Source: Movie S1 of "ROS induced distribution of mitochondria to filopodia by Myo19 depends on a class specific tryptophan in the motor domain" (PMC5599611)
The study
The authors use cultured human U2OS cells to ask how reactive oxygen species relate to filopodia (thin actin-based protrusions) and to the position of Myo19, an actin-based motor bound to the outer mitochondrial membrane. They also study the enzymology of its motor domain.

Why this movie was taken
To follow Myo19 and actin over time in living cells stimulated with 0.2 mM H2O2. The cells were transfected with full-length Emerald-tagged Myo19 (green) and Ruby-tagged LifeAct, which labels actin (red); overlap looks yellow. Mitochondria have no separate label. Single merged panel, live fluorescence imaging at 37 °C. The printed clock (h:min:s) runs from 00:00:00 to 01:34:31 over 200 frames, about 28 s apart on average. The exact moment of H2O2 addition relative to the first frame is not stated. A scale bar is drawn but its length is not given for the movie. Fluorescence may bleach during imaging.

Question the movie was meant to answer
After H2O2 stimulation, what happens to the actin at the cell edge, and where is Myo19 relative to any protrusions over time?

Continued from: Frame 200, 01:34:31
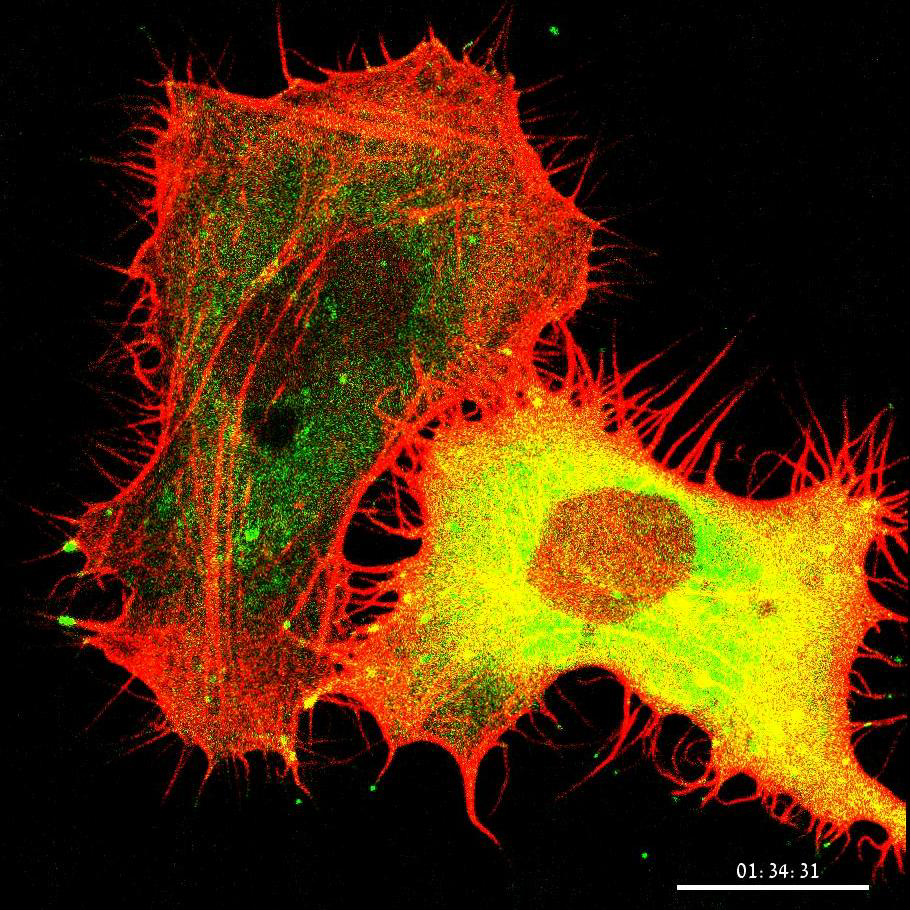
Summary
U2OS cells shape their edges by balancing flat lamellae, built from branched actin, against parallel actin bundles that form filopodia. Myo19 anchors in the outer mitochondrial membrane and walks toward barbed ends, which in filopodia face the tip.

At 00:00:00 both cells have broad actin-rich margins with few long spikes, and most Myo19 lies in the cell bodies. Until about 00:24 the right cell mainly spreads and closes gaps, while the left cell advances its upper margin and draws back its lower one. From about 00:35 actin spikes lengthen and multiply, mostly on the right cell; by 00:47 its lamella is drawing back. The left cell follows, bristling around much of its edge by 01:11. Together the flat sheets grow by about 8% to 00:47 and have lost that gain by 01:34:31, when both cells carry long spikes. Stress fibres persist in the left cell. Tip polymerisation probably builds spikes that pass the old margin; withdrawal leaves others behind.

Myo19 moves both ways. At the left cell's lower corner one patch runs to the tip of an existing actin process between about 00:19 and 00:25. A second rides out at the end of a lengthening process until about 01:00, fed by Myo19 from the cell side. Both then stall and slip slightly inward. Other spots travel inward along threads at the upper corner and along a right-cell spike. Most Myo19 stays central.

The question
The movie answers partly. The actin response is clear: broad margins at 00:00:00 and 00:23:45 give way to abundant filopodium-like protrusions at 00:47:30, 01:11:15 and 01:34:31, with some retraction fibres among them. An approximate count of long LifeAct spikes goes from about 25 to 40 in the first 36 minutes to about 100 at the end.

Myo19 sits in compact patches at or near the ends of a few protrusions, best seen at the left cell's lower corner from about 00:28 onward. Smaller spots lie along some of the right cell's outer spikes. The number of long spikes with visible Myo19 stays at roughly 8 to 15 throughout, so its share falls as spikes multiply; fading of Myo19 in the left cell, by more than half, means faint late spots could be missed. Some peripheral spots were present at the start, some were merely exposed as actin withdrew, and one bright spot drifted in from the medium. The movie does not show that these spots are mitochondria, that motor activity moved them, or, without an addition time or untreated control, that peroxide caused the changes.

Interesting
1. The left cell's corner patches gather at tips by about 00:28, before most of its filopodia appear, and the upper one moves along actin whose tip is not advancing. Myo19 localisation may depend on particular pre-existing bundles rather than on filopodium number. The order is clear; the mechanism is uncertain. Faster imaging with a mitochondrial marker and a motor-dead Myo19 would test it.

2. Small Myo19 spots run steadily inward from thread ends, for example at the left cell's upper corner from about 00:39 to 00:50. Where Myo19 settles may depend on a balance between motor stepping and retrograde actin flow, or the threads may simply shorten. The inward movement is clear; its cause is not. Tracking Myo19 against speckled actin in the same filopodia would separate these.

3. The right cell, with stronger Myo19 and LifeAct signals, becomes spiky earlier. Expression level, contact geometry or oxidative state could set the timing. Confidence is low with two cells. Many cells should be compared across expression levels, alongside a redox sensor and LifeAct-only controls.

